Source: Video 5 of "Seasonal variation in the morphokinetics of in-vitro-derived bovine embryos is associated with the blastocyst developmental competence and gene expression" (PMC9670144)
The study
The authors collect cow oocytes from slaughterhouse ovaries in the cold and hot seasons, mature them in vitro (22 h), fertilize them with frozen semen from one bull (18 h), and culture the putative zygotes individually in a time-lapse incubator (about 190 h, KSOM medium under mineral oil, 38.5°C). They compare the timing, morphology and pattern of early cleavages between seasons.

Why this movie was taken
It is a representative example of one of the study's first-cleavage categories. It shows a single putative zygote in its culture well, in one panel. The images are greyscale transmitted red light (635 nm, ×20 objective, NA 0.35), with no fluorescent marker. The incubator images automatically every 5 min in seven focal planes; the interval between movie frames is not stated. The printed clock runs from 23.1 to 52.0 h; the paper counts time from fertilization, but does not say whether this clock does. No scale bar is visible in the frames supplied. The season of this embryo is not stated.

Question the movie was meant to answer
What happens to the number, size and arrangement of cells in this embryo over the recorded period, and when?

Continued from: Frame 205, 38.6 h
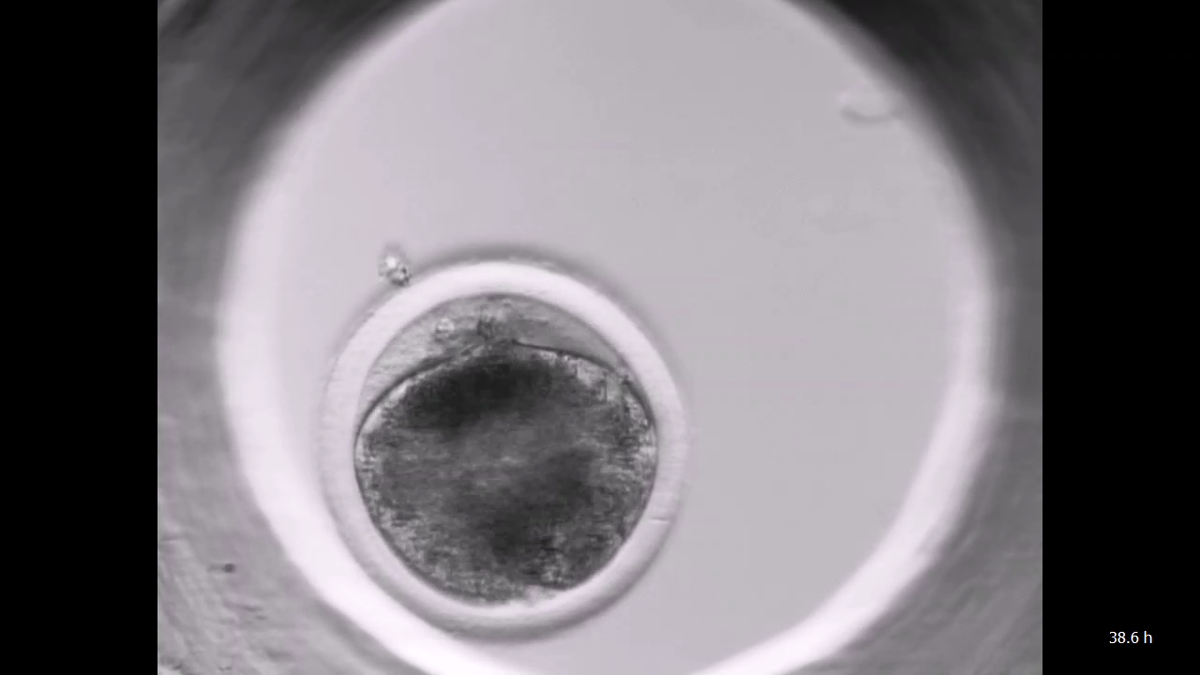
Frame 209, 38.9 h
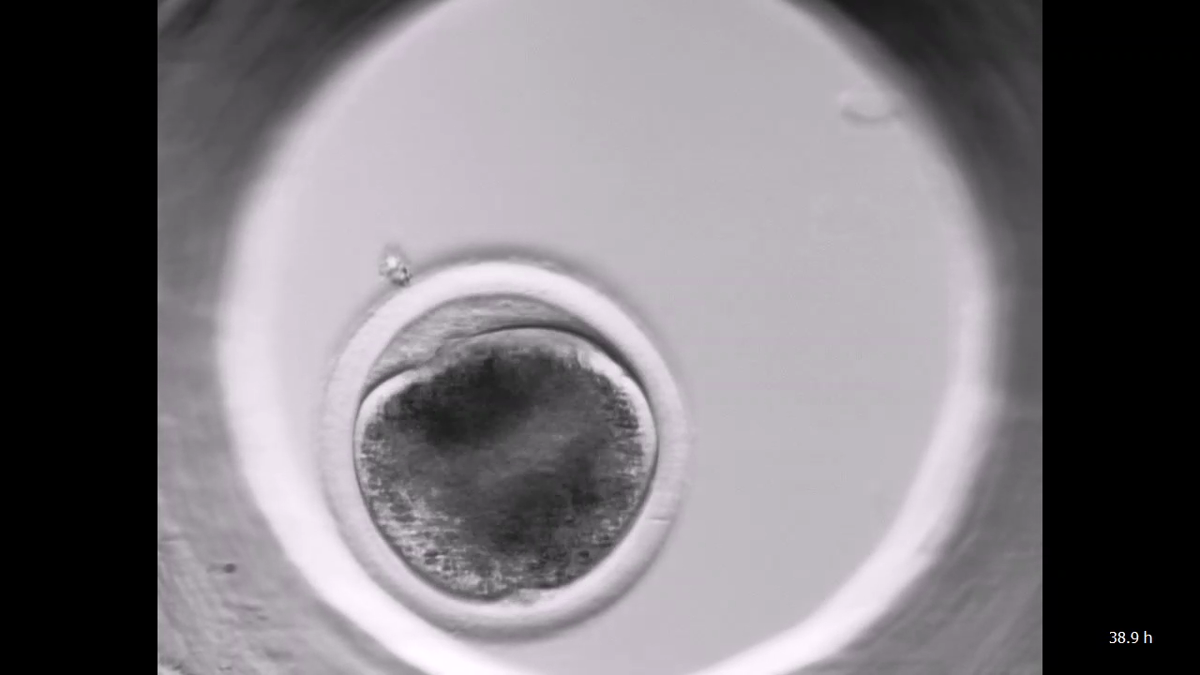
The embryo's cortex is still contracting, and its surface breaks into rounded shoulders and a dome without a clear new furrow. Clear cytoplasm first collects under the membrane on one shoulder by 38.7 h. By 38.9 h that shoulder rounds up, and a shallow cleft separates it from a dome bulging into the fluid space. This cleft lies close to where the notch between the two lobes had flattened, so the two surfaces may be the original blastomeres showing again rather than new daughters. The opposite shoulder also gains a bright cap, with the dome's edge appearing to cross just outside it, so a third cell is not excluded. The retreat seen earlier has reversed at the dome, probably because cortical contraction pushes cytoplasm into it.

Similar caps formed just after the first furrow, so granule-free cytoplasm at the cell margins fits late mitosis, when cortical flow and spindle remodelling could move lipid droplets inward; caps alone do not show that a cell has divided. Meanwhile the original cleft beside the grainy material shrinks to about 2% of the embryo's diameter, less than half its depth at 37.2 h.

The flank notch seen at 38.6 h has smoothed out, so it was not a lasting furrow.

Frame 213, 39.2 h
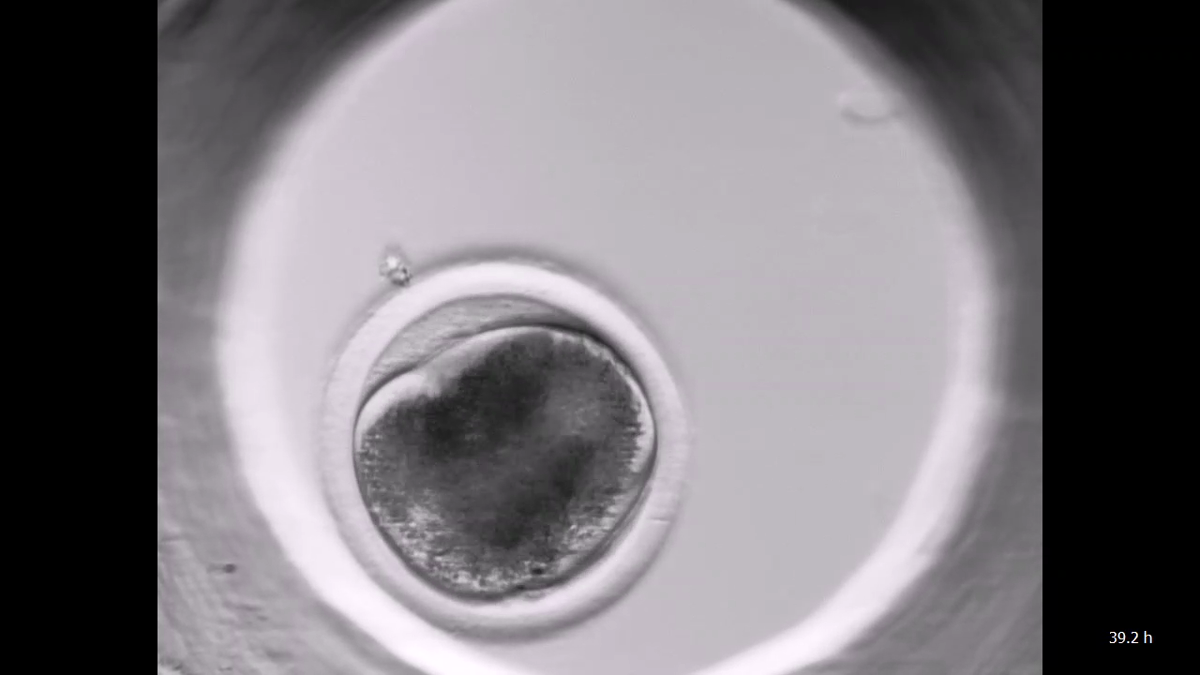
The embryo is losing the last trace of its first cleavage while cortical contraction spreads to a different flank. The cleft beside the grainy material, still a small notch at 38.9 h, is almost level with the surrounding surface by 39.2 h. Over the same interval the surface next to it flattens and pulls away from the zona, opening a narrow gap that shows more than one edge. Rising actomyosin tension could cause this retraction; a roll of the embryo could add to it.

On the opposite side, the dome spreads toward the shoulder and their cleft becomes a shallow concavity rather than deepening. Granules withdraw beneath it, leaving a clear cap that thickens into a wedge at the junction. Lipid droplets and organelles are therefore still being swept from the cortex, which fits a mitotic cycle but does not prove a closing furrow. Inside, two dense patches lie either side of a paler diagonal band. They may be organelle masses in separate cells or in shared cytoplasm, since no membrane is visible between them.

With one cleft nearly gone and the other shallower, the outline now points more toward one body than toward three blastomeres, although cells stacked in depth could hide a boundary.

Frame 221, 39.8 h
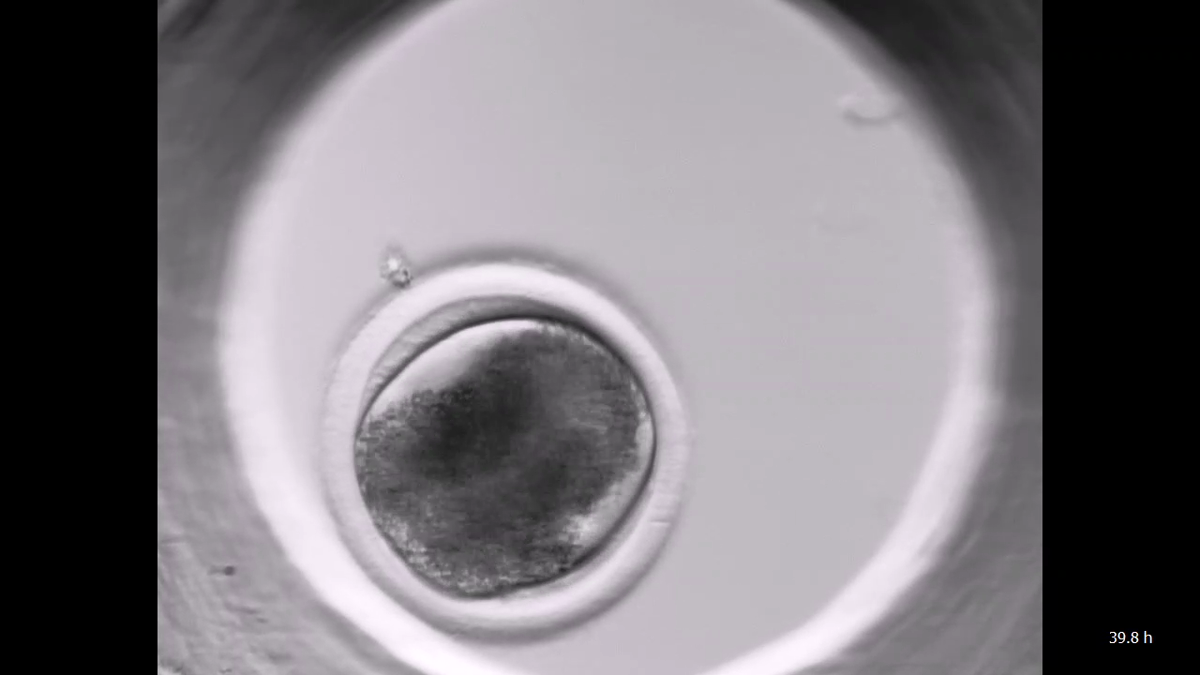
The cortical contraction is relaxing, and the embryo regains a rounded outline without completing a new furrow in view. The shallow concavity between dome and shoulder fills in by about 39.3-39.5 h, then becomes one convex arc that advances into the fluid space by 39.8 h. The flattened surface beside the grainy material also rounds out, narrowing its gap, and no notch returns there. Falling actomyosin tension would explain both, although cells spreading against each other, or rolling, could hide a real boundary.

The granules stay away from the cortex: the clear wedge broadens into a continuous crescent beneath the arc, and a pale rim grows along the opposite flank. Lipid droplets and organelles therefore remain gathered inward after the surface relaxes, as they did after the first furrow. The paler band between the dense patches blurs, so it gives no evidence of a membrane between them.

Both clefts are now smooth, so this second contraction has left no lasting furrow in view. A transient contraction or a regressing furrow would both explain that, and the two blastomeres of the first cleavage may be merging.

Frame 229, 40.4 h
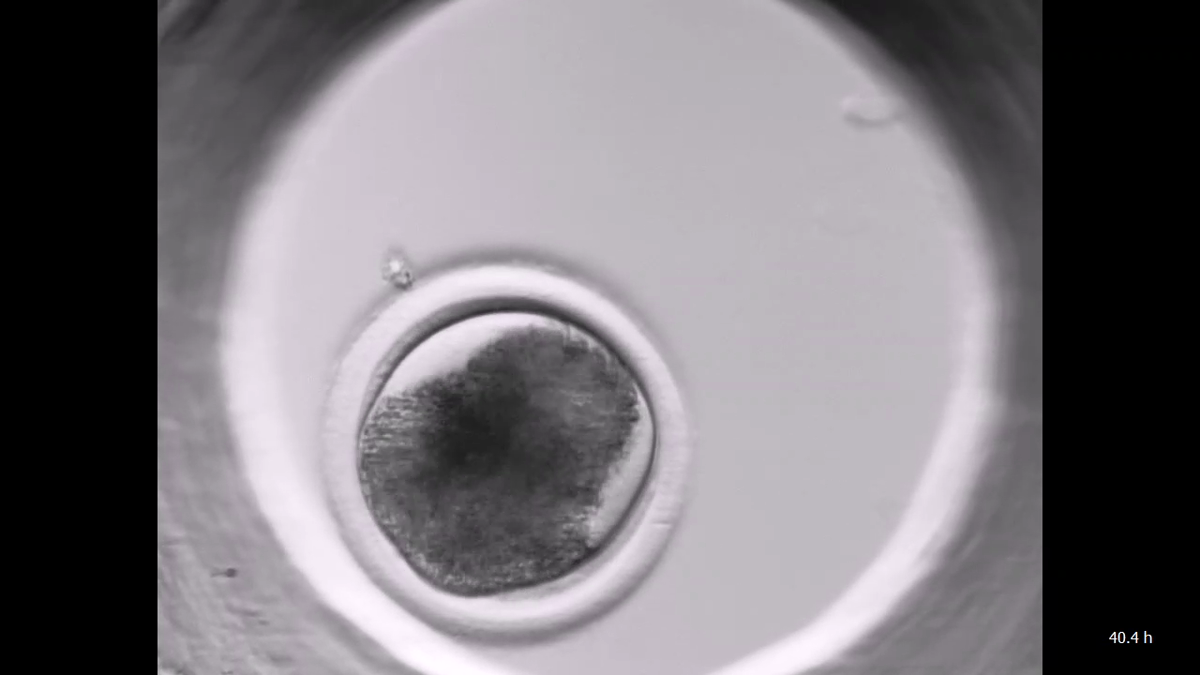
The embryo goes on sorting its cytoplasm under a relaxed, rounded surface, with no new furrow. Between 39.8 and 40.4 h the clear crescent thickens as its membrane spreads slightly further into the fluid space, while the granules beneath hold a ragged, stepped edge. On the roughly opposite flank the thin rim becomes a second broad cap, mostly by 40.1 h, because granules withdraw from a membrane that barely moves. Lipid droplets and organelles are therefore probably being drawn inward by cortical flow or microtubules. Inside, the paler band fades further and one dense mass now dominates.

No membrane crosses either clear cap, unlike at 27.9 h, when two outlines were visible there. With one nearly continuous outline, the earlier cleft may have regressed and the blastomeres merged, a reverse cleavage; two cells stacked in depth would look similar. My assumption that the first cleavage completed, which underlay the "second cycle" timing, is therefore uncertain.

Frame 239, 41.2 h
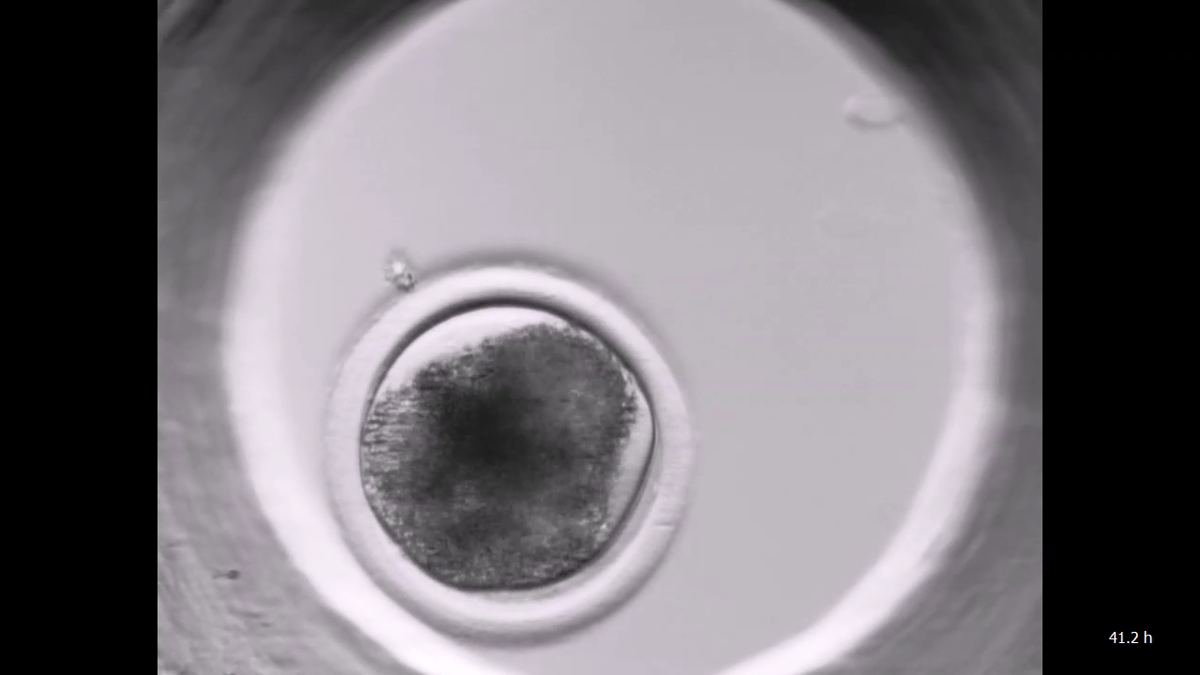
The embryo has stopped sorting its contents inward and is starting to spread them back toward the cortex, still without a furrow. Between 40.4 and 41.2 h granules advance into the large clear crescent: its stepped inner edge fills in and smooths by about 40.7 h, and the crescent is thinner by 41.2 h. On the opposite flank the second cap shrinks more slowly, mainly toward one end. The membrane barely moves, so lipid droplets and organelles are shifting within the cytoplasm, probably as cortical flow weakens and interphase microtubules regrow.

The caps refilled after the first furrow too, though over hours. Contraction, clearing and now partial refilling therefore fit a second mitotic cycle whose cytokinesis failed or regressed, but the nuclei that would show this stay hidden.

The outline remains one smooth curve with no membrane crossing either cap. That keeps merged blastomeres plausible, although cells stacked in depth are not excluded.

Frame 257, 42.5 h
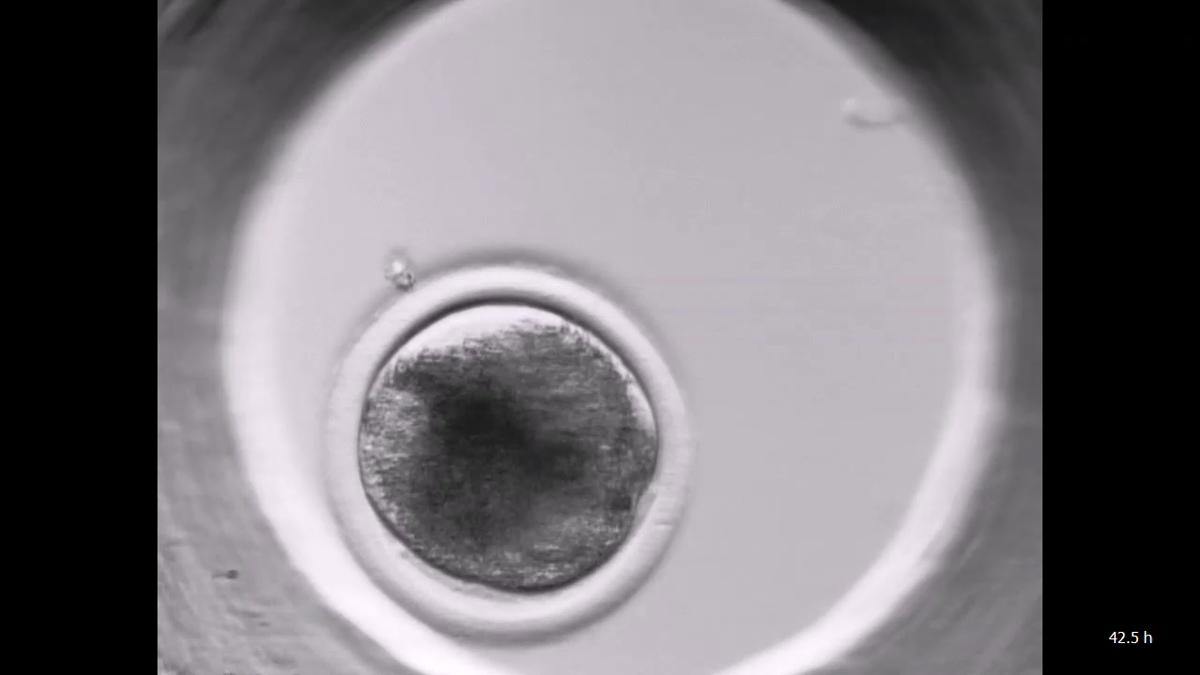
The embryo keeps spreading its contents back to the cortex, mainly on the flank with the second cap. Granules advance from that cap's lower end between 41.6 and 42.1 h and almost reach the membrane by 42.5 h. The large crescent thins only slightly, chiefly at its ends, so the recovery is uneven. Lipid droplets and organelles are probably dispersing as cortical flow subsides and interphase microtubules regrow, which strengthens the reading of an exit from mitosis. The central dense mass also stretches toward the refilling flank, though overlap or a focal change could contribute.

From about 42.2 h the membrane dips inward just below the refilled cap, forming a small notch with a pale body beside it by 42.5 h. This could be local cortical contraction, an early furrow, a boundary between stacked cells, or a dent around a polar body or fragment. No cleft runs inward or appears on the opposite side. Elsewhere the outline stays smooth and round, so merged blastomeres remain plausible but unproven.

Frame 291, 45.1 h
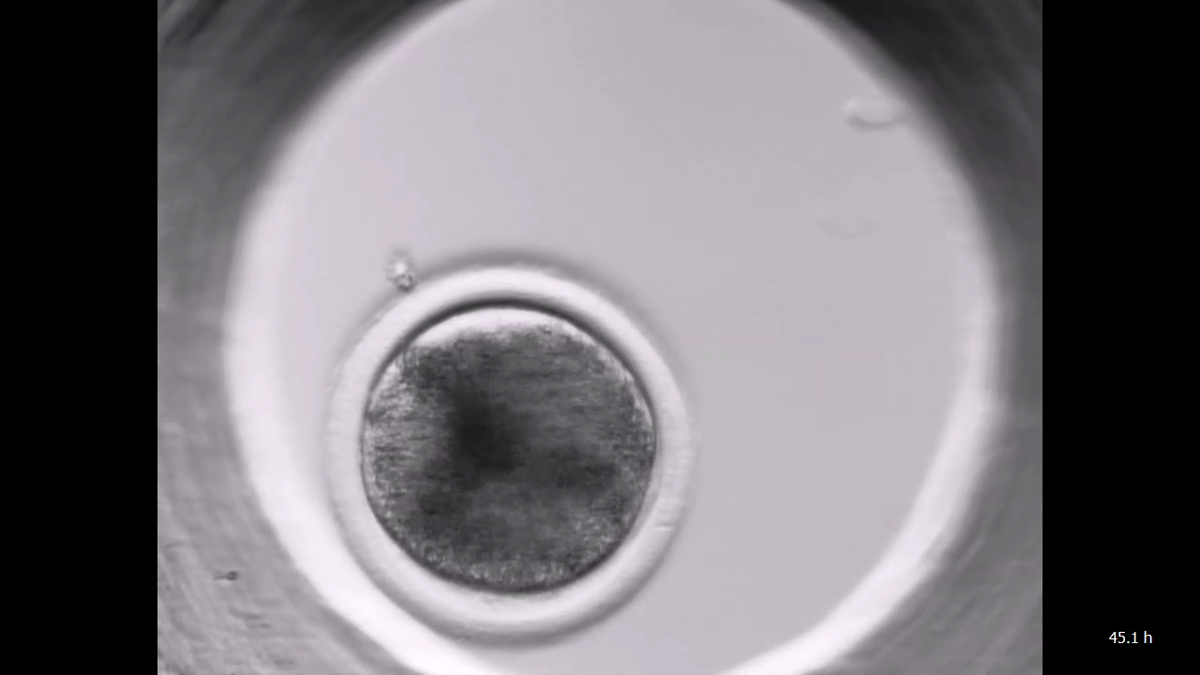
The embryo is settling back into a quiet, interphase-like state as one rounded body, with no second division completed in view. The notch was transient: it is only a shallow flattening by 43.0-43.3 h and the flank is smoothly curved by 45.1 h. That argues against an early furrow and favours a brief cortical contraction or a dent around the pale body, which is no longer visible.

Granules keep moving into the large clear crescent, whose slanted inner edge flattens into a thinner, more even arc, while the opposite cap is filled. Lipid droplets and organelles are probably spreading on regrowing microtubules as cortical tension falls. The dense mass does not disperse: its main part shifts within the cell but stays off-centre, about a quarter of the radius from the middle, with a fainter patch toward the refilled flank. These could be organelles around two hidden nuclei, but no nucleus or membrane is visible.

The lasting round outline makes reverse cleavage more likely, though cells stacked in depth could still hide a boundary.

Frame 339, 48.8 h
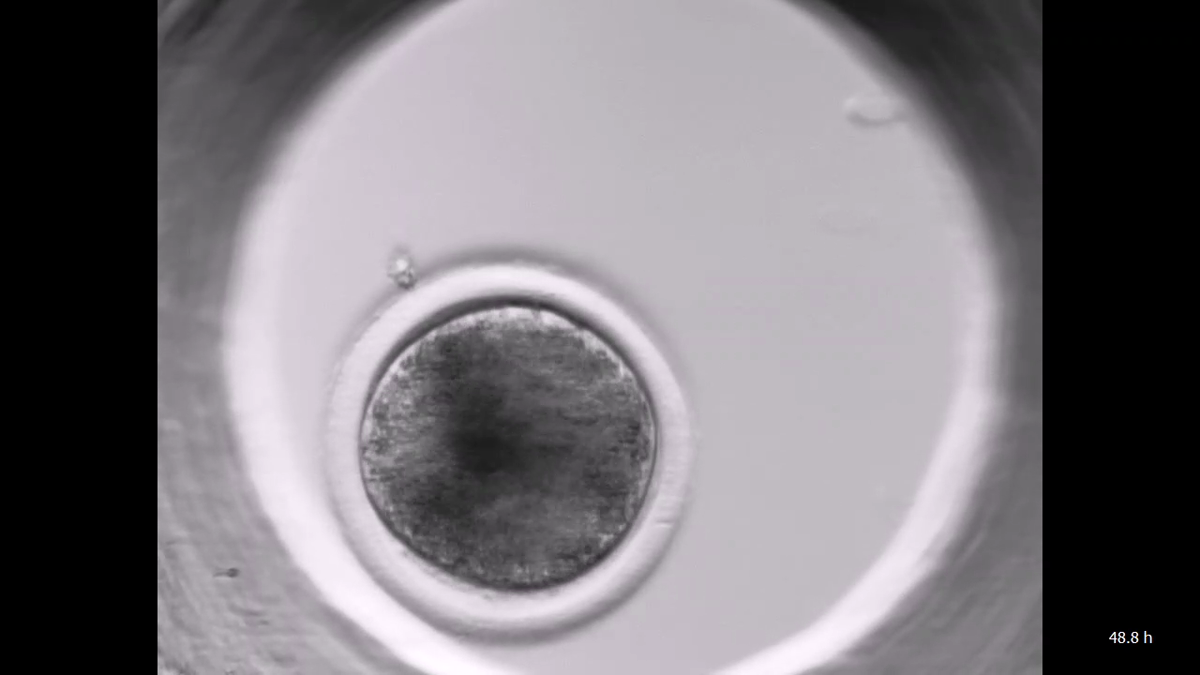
The embryo stays in an interphase-like state as a single rounded body, and its contents almost finish spreading back to the cortex. Granules advance steadily through the large clear crescent, breaking it into a thin, patchy rim by about 47 h and leaving only a narrow remnant by 48.8 h. The membrane stays in place, so lipid droplets and organelles are moving within the cytoplasm, probably on interphase microtubules while cortical tension is low. This slow refilling nearly completes the recovery from the clearing that began around 38 h, much as after the first furrow.

The off-centre dense mass persists but its edge softens, and the fainter patch toward the opposite flank fades into the surrounding granules. That weakens my suggestion that the two patches marked two nuclei.

No cleft reopens in the nine hours or so since the last one smoothed, and the embryo nearly fills the zona as the zygote did. Reverse cleavage into one cell, probably with more than one nucleus or extra chromosome sets, is now the best reading, though a boundary hidden in depth cannot be excluded.

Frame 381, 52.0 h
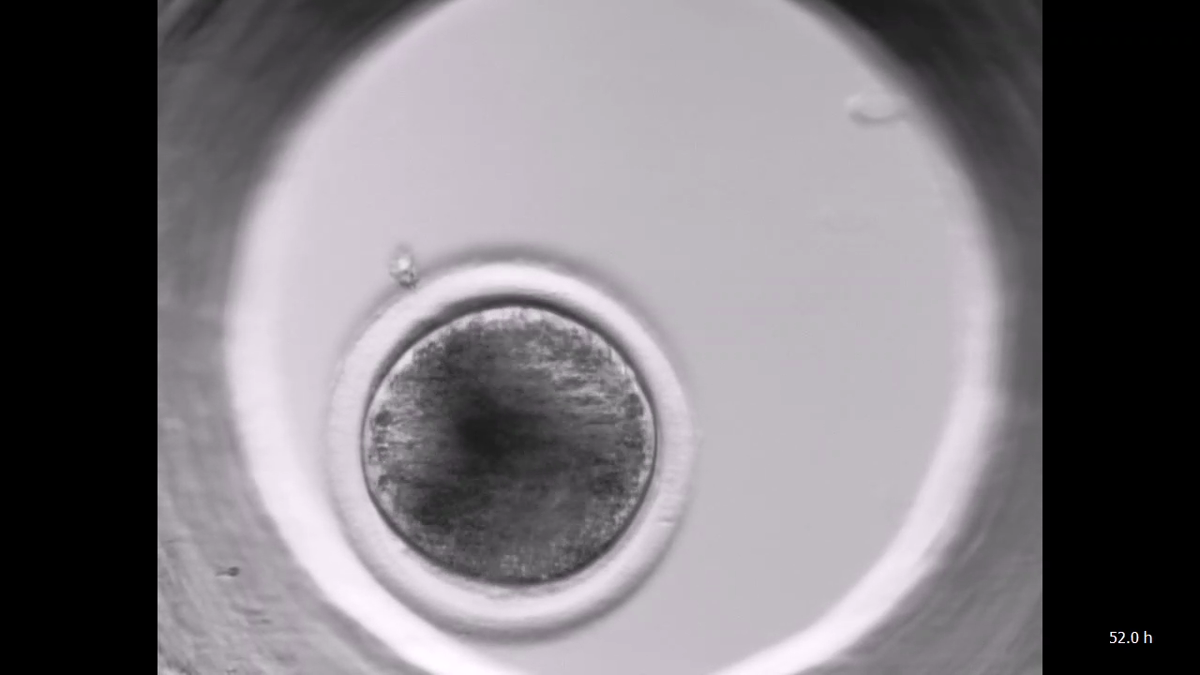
The embryo stays in a quiet, interphase-like state and ends the recording as one rounded body nearly filling the zona, with no furrow, retraction or new clear cap between 48.8 and 52.0 h. Normally dividing bovine embryos reach their third cleavage about 12 h after the second, at a median of 51.0 h after fertilization [PMC9604948]. A third contraction might therefore have been expected by about 50 h. Its absence hints that the cycle has lengthened or stopped, but the recording ends only about two hours later and the cytoplasm hides the nuclei. Granules reach almost to the membrane, the thin remnant of the clear crescent no longer shrinks, and the off-centre dense mass persists with only small shifts, so the cytoskeleton is probably holding organelles in a stable arrangement.

Across the movie, one cell furrowed into at least two overlapping lobes at about 27.4-27.6 h, of doubtful equality. The lobes lost their boundary on one side by 38.0 h and the last cleft by about 39.2 h. Reverse cleavage remains the best reading, probably because an incomplete division reopened or the daughters fused. If the clock counts from fertilization, normally developing bovine embryos would commonly have four to eight cells by now.

